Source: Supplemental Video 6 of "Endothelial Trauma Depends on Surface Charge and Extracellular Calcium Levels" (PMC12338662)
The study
The authors expose cultured endothelial cells and opened mouse arteries to extracellular histones, proteins released in trauma and sepsis, and examine calcium entry, plasma membrane behaviour and cell survival at different extracellular calcium levels.

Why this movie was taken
It belongs to the ionomycin set. Ionomycin (10 µM in the methods), a calcium ionophore, serves as a calcium-overload comparison for histones. Live human endothelial cells (EA.hy926 line) are labelled with FM1-43, a dye that fluoresces when inserted in lipid membranes; it normally does not cross into intact cells but can stain internal membranes of damaged or permeabilised ones. Top: full field in grey, about 490 µm wide, with a box. Bottom: the boxed region enlarged (about 70-97 µm wide), in blue-green-white, presumably low to high intensity. Both are drawn in tilted perspective. The clip covers a 30 min recording at 96x speed (about 4 s per frame); no clock is printed, and its exact start relative to ionomycin addition is not stated. The scale bar value is not readable.

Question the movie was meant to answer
How do the shape of the cells' plasma membranes and the distribution of the dye change, if at all, during ionomycin exposure?

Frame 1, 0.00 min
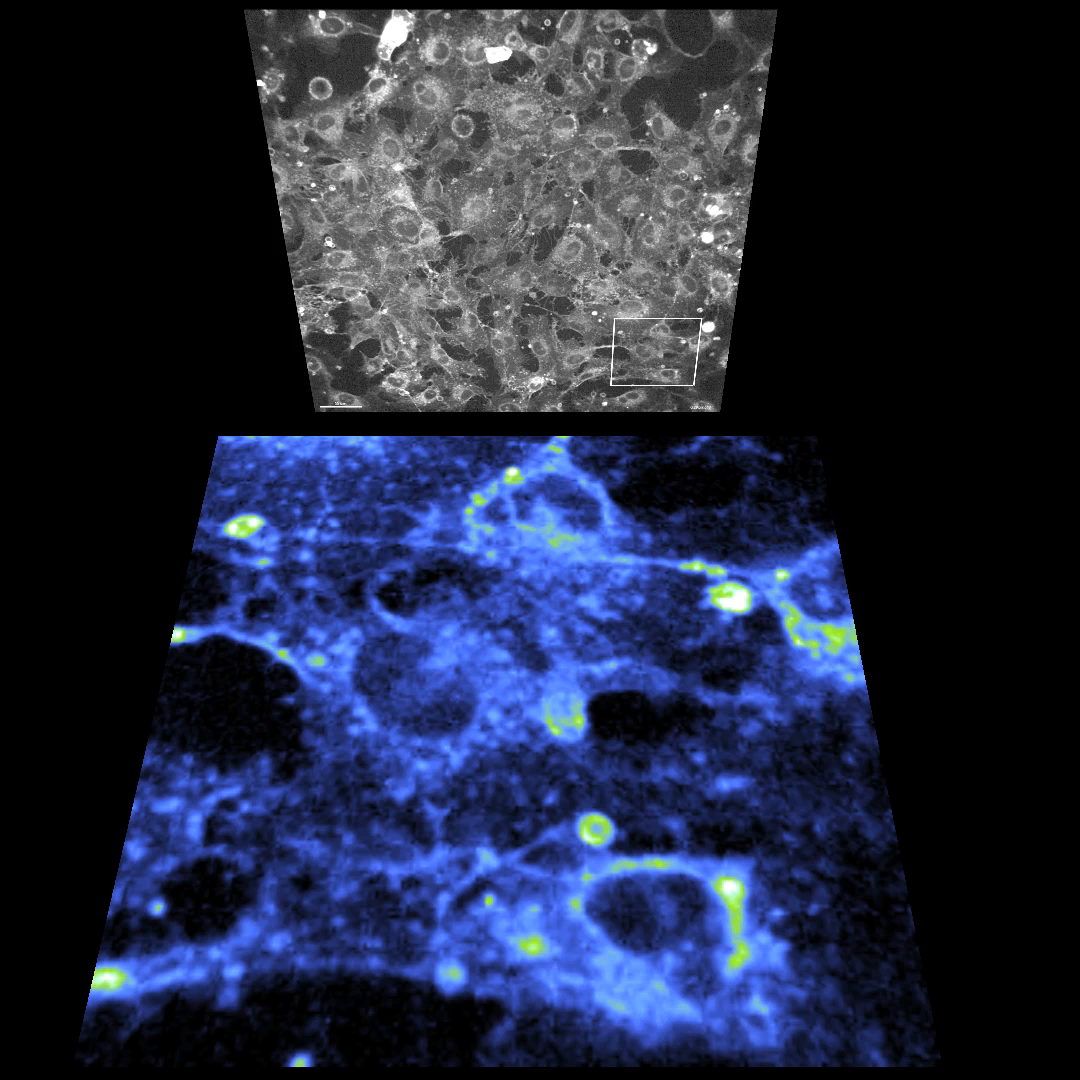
These EA.hy926 endothelial cells form a spread but incomplete layer, joined by thin processes and broken by cell-free gaps. Endothelial cells normally hold cytosolic calcium near 100 nM, about ten-thousandfold below the outside, by pumping it out across a tight plasma membrane. Ionomycin carries calcium across that membrane and also releases it from internal stores. In other cells, overload of this kind activates calpains, weakens the membrane's hold on cortical actin, scrambles lipids and drives blebbing, vesicle shedding or repair by exocytosis. The movie asks which of these shape changes follow here, and whether FM1-43 stays at the surface or reaches inner membranes.

At this point most cells are still flat and keep their outlines, with oval nuclei that exclude the dye. FM1-43 marks cell edges and processes, but also a grainy cytoplasm and the rims of nuclei. Some dye is therefore probably already inside, through endocytosis or early permeabilisation, although surface membrane above and below the nucleus could add to this signal. A few micrometre-scale rings and bright bodies sit on or beside cells, probably blebs or shed vesicles, and a few intensely stained cells elsewhere may be damaged or dead. Because the time of ionomycin addition is unknown, this is a starting reference rather than a proven resting state.

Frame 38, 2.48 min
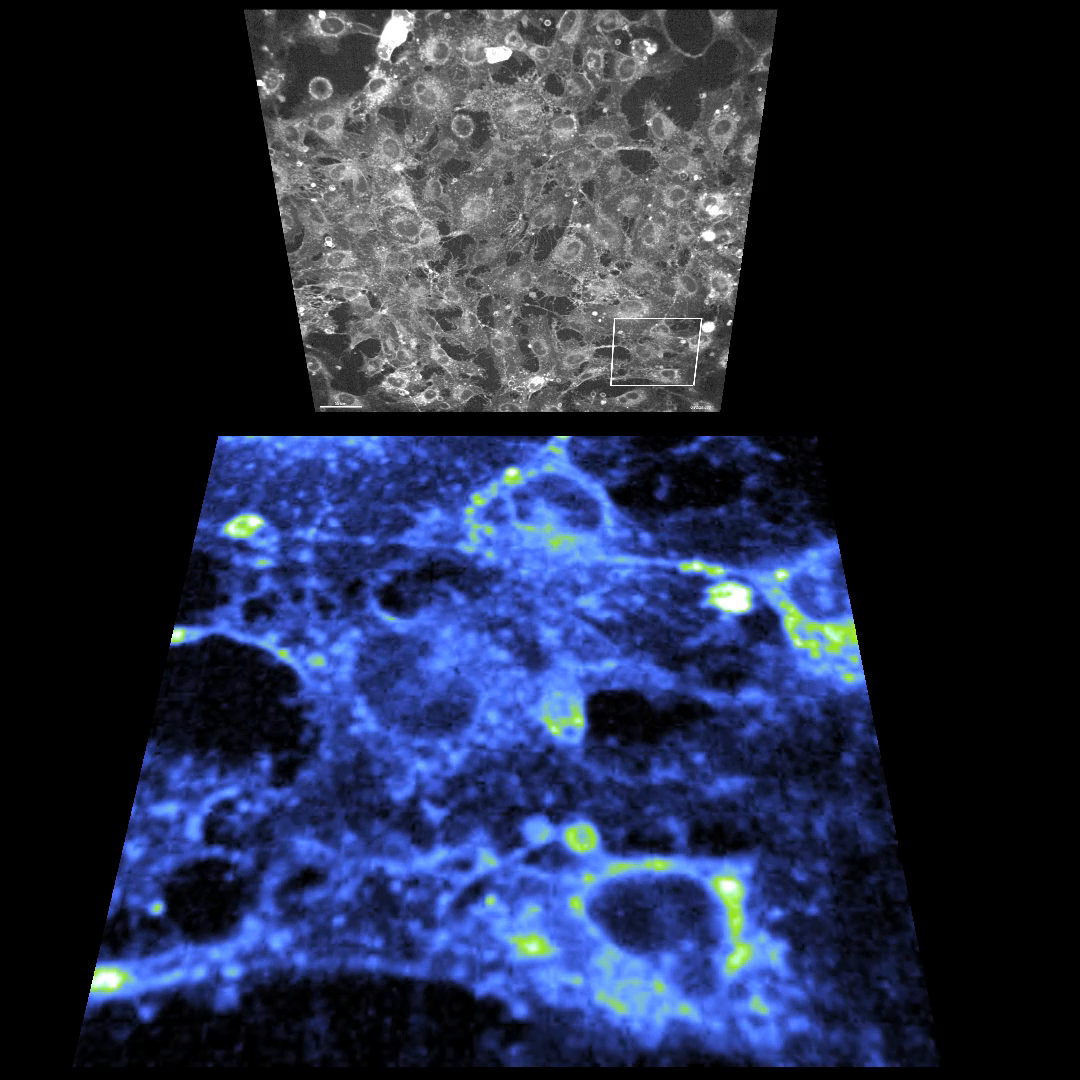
In the enlarged region the endothelial cells mostly hold their shape over these two and a half minutes: they remain spread, their processes stay connected, the gaps between them persist and nuclei still exclude FM1-43. Any calcium load so far has therefore not caused widespread blebbing, retraction or flooding of the nuclei with dye. This does not show that calcium is still low, since the membrane response could lag behind calcium entry.

Isolated sites elsewhere may already be responding. Beside a cell near the edge of the wider field, a ring about 10 µm across emerges almost in place between about 0.7 and 2.5 min, as an inflating bleb would; a second, about 5 µm across, sharpens over a thin, dim area just outside the enlarged region. A focus change could also sharpen such rims.

The ring-shaped body at the tip of a thin process shifts by about a micrometre or two but stays beside it, as expected for a tethered bleb or vesicle. A fainter round body has just appeared next to it, either a new bleb or a loose vesicle entering the focal plane.

Near the lower cell's nucleus, FM1-43 spots become slightly brighter, perhaps through endocytosis or slow dye entry.

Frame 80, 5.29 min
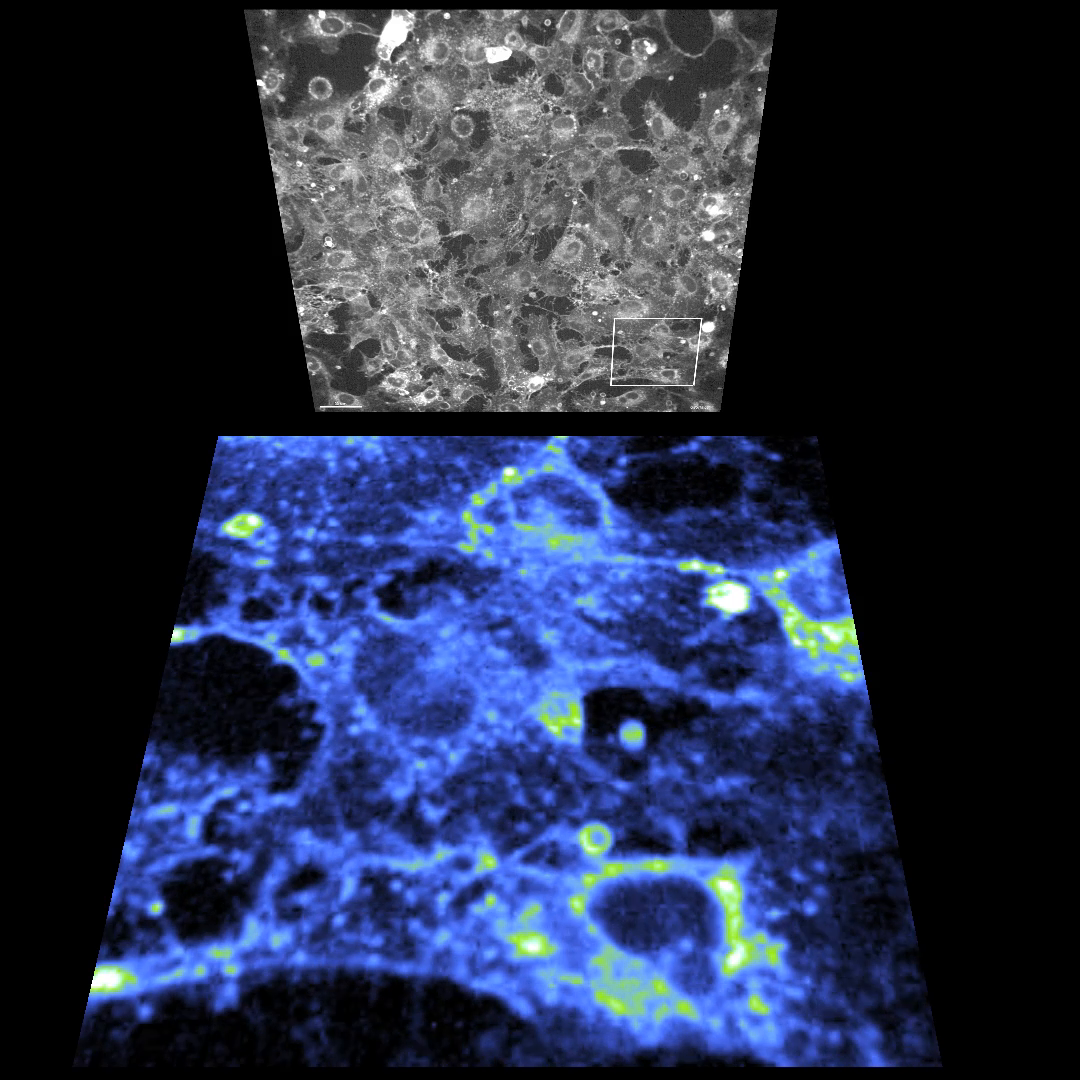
The small round body beside the tethered ring turns out to be a loose vesicle rather than a new bleb. It skirts the ring, moves away over the neighbouring thin cell sheet and ends in the cell-free gap, a net shift of roughly 19 µm in under three minutes. Its path is uneven, fastest between about 3.4 and 4.1 min and slower in the gap. Brownian motion or gentle flow could carry a body about 3 µm across this far. Its FM1-43 signal shows that it contains lipid membrane, but it was already separate when first seen, so this does not show ionomycin-triggered shedding.

The ring-shaped body stays within a few micrometres of the process tip, which still favours a tether or adhesion. The enlarged cells remain spread and free of new blebs, but outside them the ring beside the cell at the field's edge widens from about 10 to 12 µm and brightens without retracting, so some cells are probably blebbing well before others. FM1-43 patches around the lower cell's nucleus continue to brighten modestly while the nucleus stays dark. Dye is probably accumulating slowly in cytoplasmic membranes, through endocytosis or limited leakage, without flooding the nucleus.

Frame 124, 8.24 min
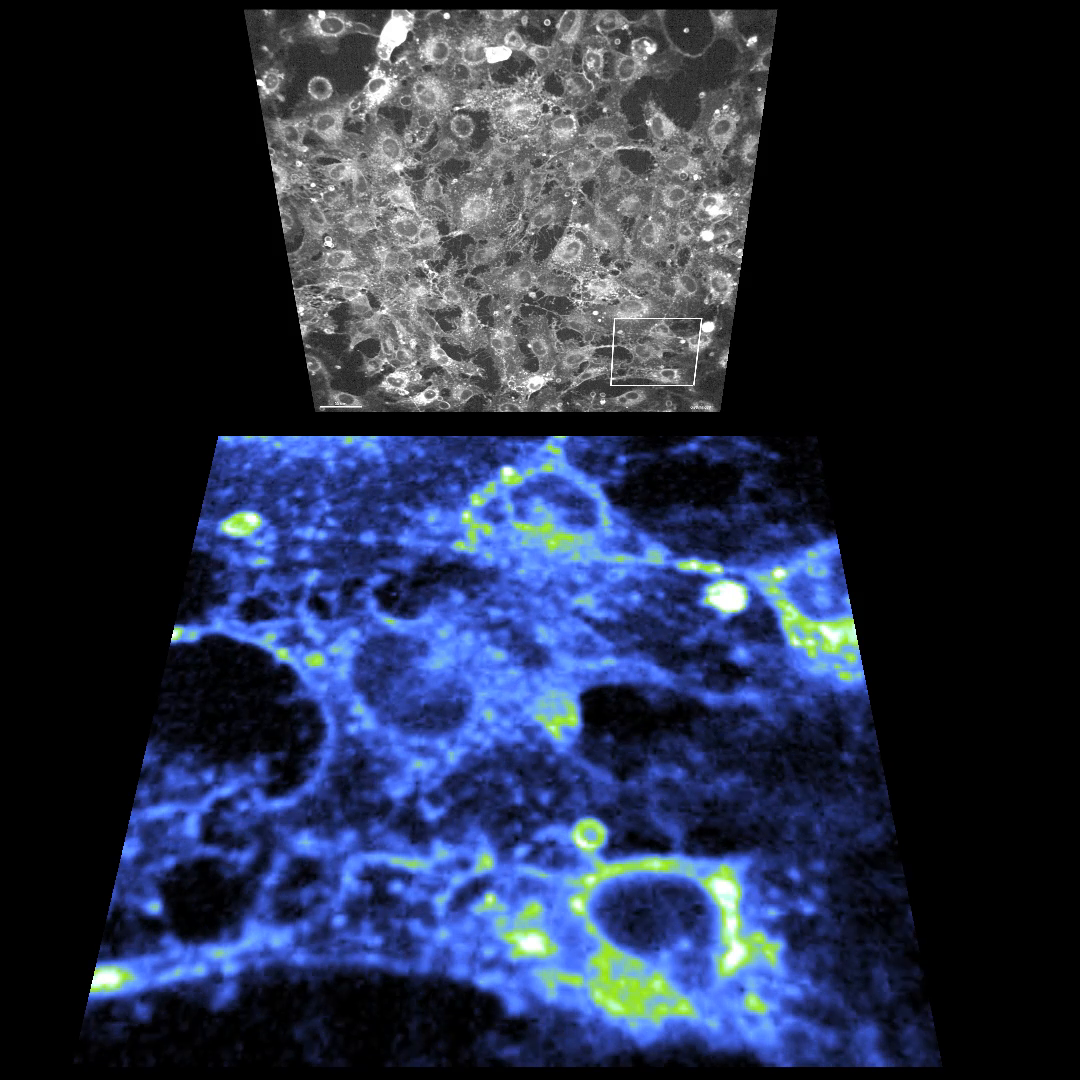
The enlarged cells still resist any overt shape change: they stay spread, the gaps persist and none bursts into blebs. The wider field is less uniform. The ring beside the cell at the field's edge holds near 13 µm without retracting, and just outside the enlarged region another faint ring, about 7 µm across, emerges between 6.6 and 8.2 min, so probable blebs are arising one by one. Inside the lower cell, FM1-43 around the nucleus brightens further and merges into larger patches while the nucleus stays dark. This supports slow staining of cytoplasmic membranes, by endocytosis or limited leakage, over abrupt rupture.

The central cell's nucleus now stands out more sharply and the thin sheets beside it look dimmer. The cell may be thickening as its cortex tightens, but a small focus shift would do the same.

The loose vesicle lingers in the gap, wanders along its edge, crosses onto the neighbouring sheet by 7.8 min and is gone by 8.2 min. A second, smaller one appears over the sheet near 5.9 min, drifts away from the lower cell and also fades. Both probably drift out of the imaged plane; neither is seen budding from a cell. The ring-shaped body stays at the lower cell's margin, jittering about a micrometre, so it still looks tethered.

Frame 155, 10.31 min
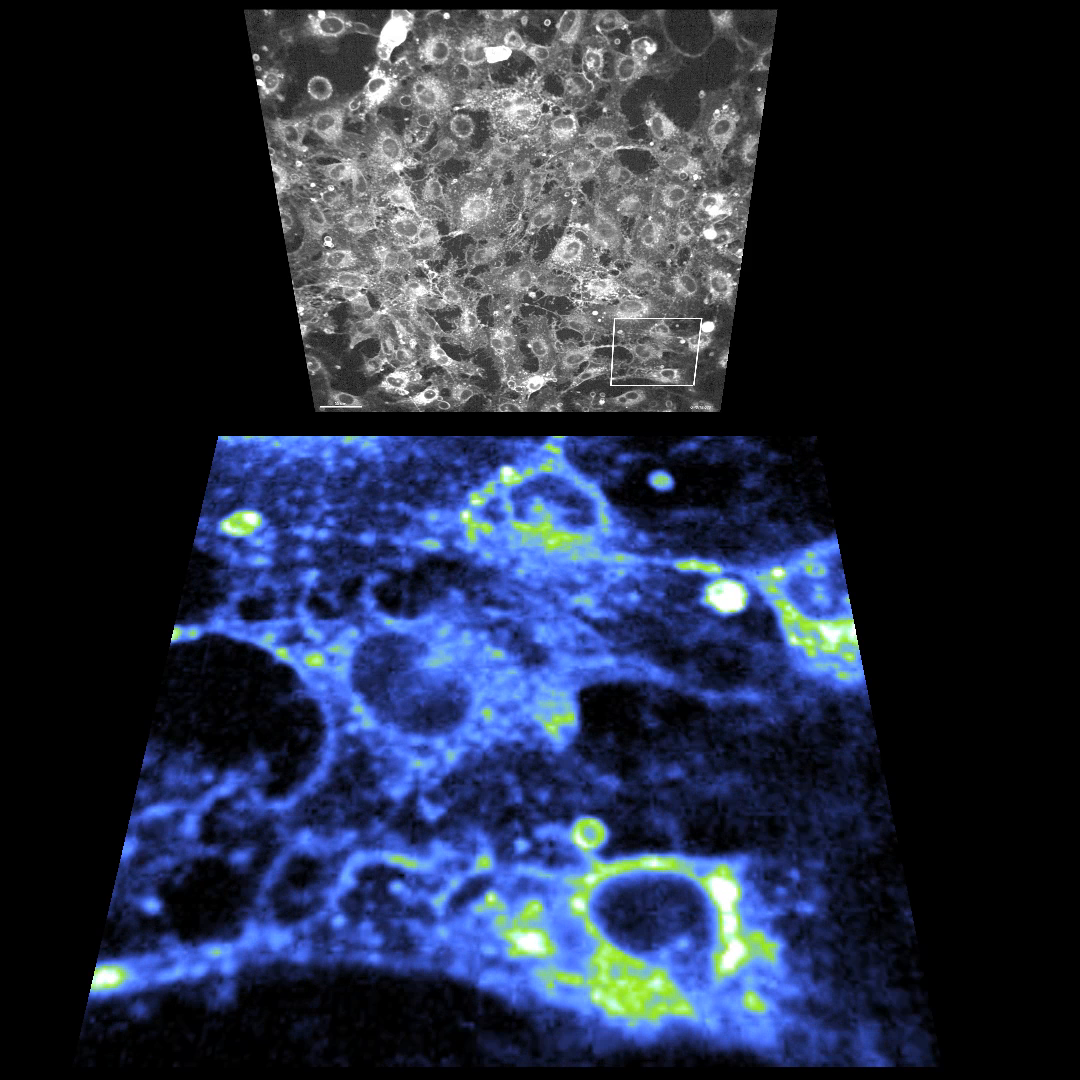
The enlarged cells still keep their overall shape, with spread bodies, intact processes and no burst of blebs. Any calcium-driven weakening of their cortex has not yet become visible as gross deformation, although just outside this region the newest ring widens to about 9 µm, probably as a slowly inflating bleb. Within it, the central nucleus is sharper, thin sheets beside it are dimmer, and small rounded openings near the left-hand gaps have clearer rims. The sheets may be thinning or drawing back as the cortex tightens, but a slow focus shift is equally plausible because several cells sharpen together.

Around the lower cell's nucleus, FM1-43 patches keep brightening a little more slowly than before, and the nucleus remains dark, so dye is still accumulating in cytoplasmic membranes.

A membrane body about 3 µm wide appears by 9.24 min in the dark area beside the upper cell and wanders there by a few micrometres. A fainter spot near that cell's process until about 8.6 min could be the same body, but no budding is seen. The ring-shaped body dips toward the lower cell near 9.6 min and returns, still consistent with a tether.

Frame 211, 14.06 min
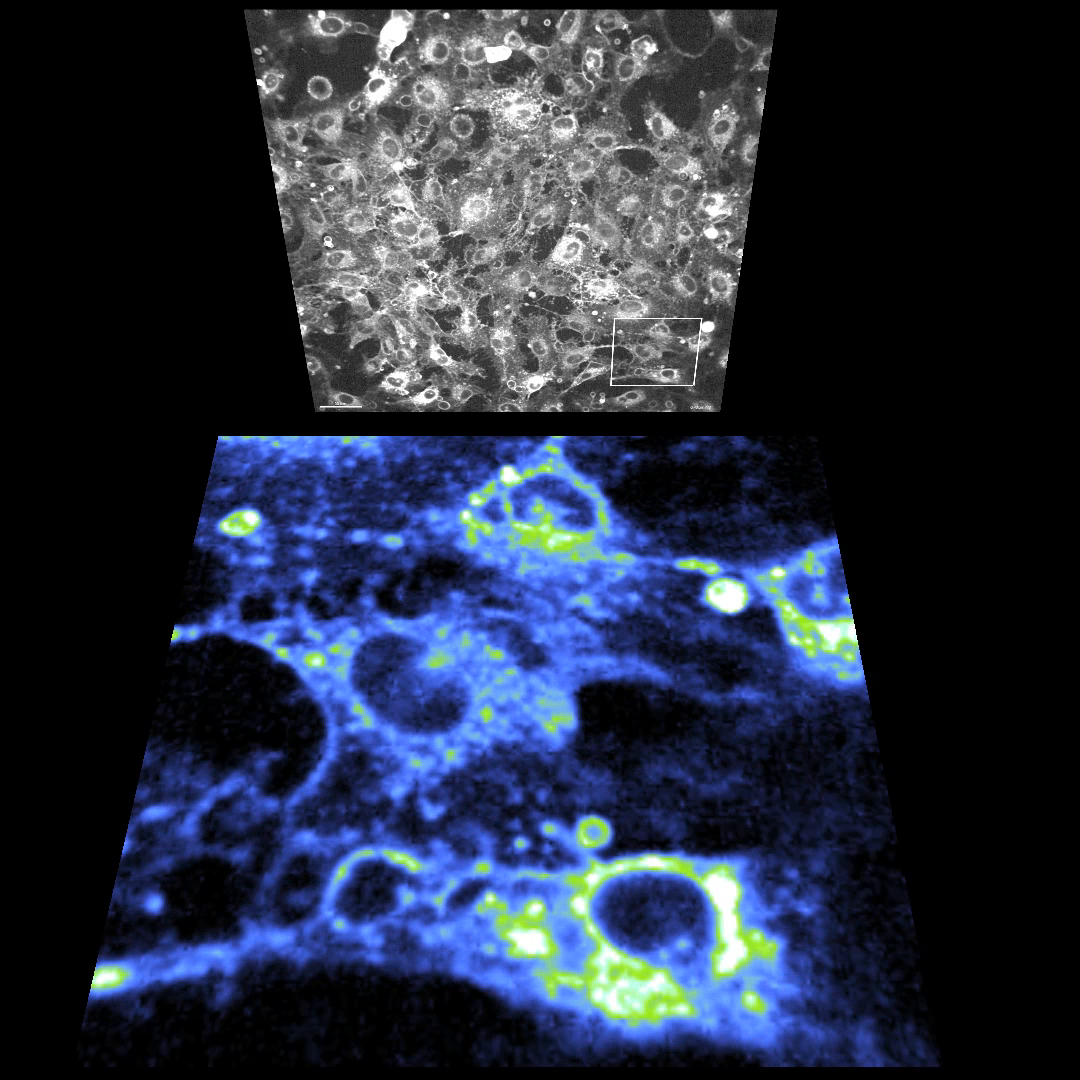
The enlarged cells are still spread and intact, but one local membrane change now stands out. On the thin process beside the lower cell, a curved membrane edge rounds up and brightens, becoming a nearly closed ring about 9-10 µm across by 12.8 to 14.1 min. Its dark interior fits either a bleb, where calcium-weakened cortex lets membrane bulge out, or a cell-free hole being enclosed by the sheet. It grew from an existing edge and nearby holes look similar, so I cannot yet call it a bleb. Rings elsewhere in the field also sharpen and new ones appear during this interval, so the change is not private to this cell.

Around the lower cell's nucleus, FM1-43 patches brighten further and merge. Both this nucleus and the central cell's remain largely dark, arguing against rupture and favouring continued staining of cytoplasmic membranes.

The loose body beside the upper cell drifts out of view, while the ring-shaped body briefly dips toward the lower cell and recovers, probably still tethered.

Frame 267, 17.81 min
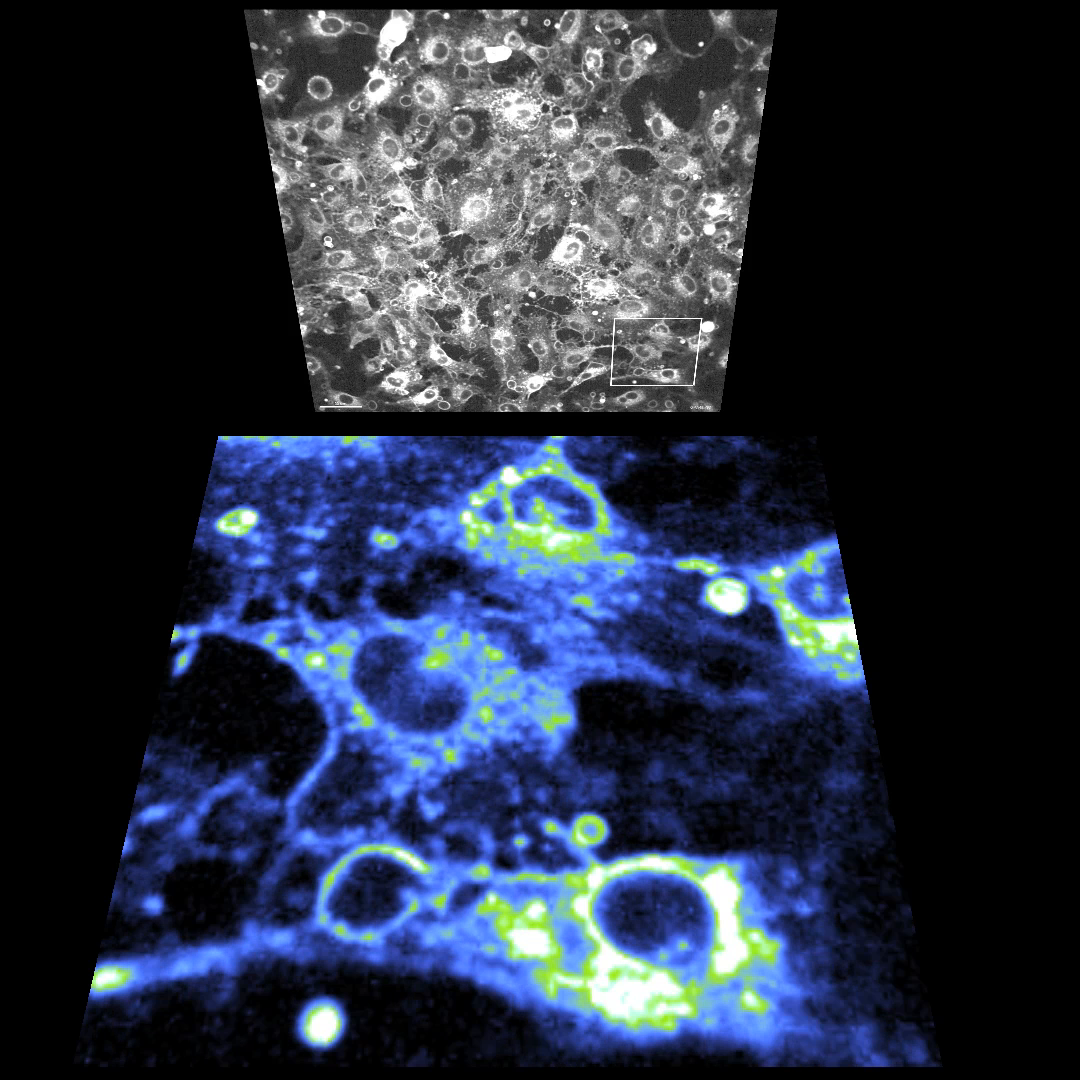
The lower cell is probably growing a bleb: the rounded membrane on its thin process expands slowly from about 9 to 11-12 µm, and its far side sharpens into an almost continuous FM1-43-lined rim that stands apart from the process. A cell-free hole bounded by sheet need not acquire such a smooth, outward-curving wall, so the bleb reading gains weight, though a swelling vacuole or a widening hole remains possible. In other cells, calcium-activated calpain loosens membrane from cortical actin and pressure inflates it; organelle-poor fluid would explain the dark interior. Here the growth takes minutes, slower than a typical transient bleb, and there is no retraction.

FM1-43 patches around the same cell's nucleus keep brightening while the nucleus stays mostly dark, so membranes are still loading dye without evident nuclear flooding. The central cell's edge along the left gap sharpens and straightens, perhaps from tension or sheet thinning.

A loose vesicle about 5 µm across drifts into the lower gap from outside the enlarged region after 16.5 min, so its origin is unknown.

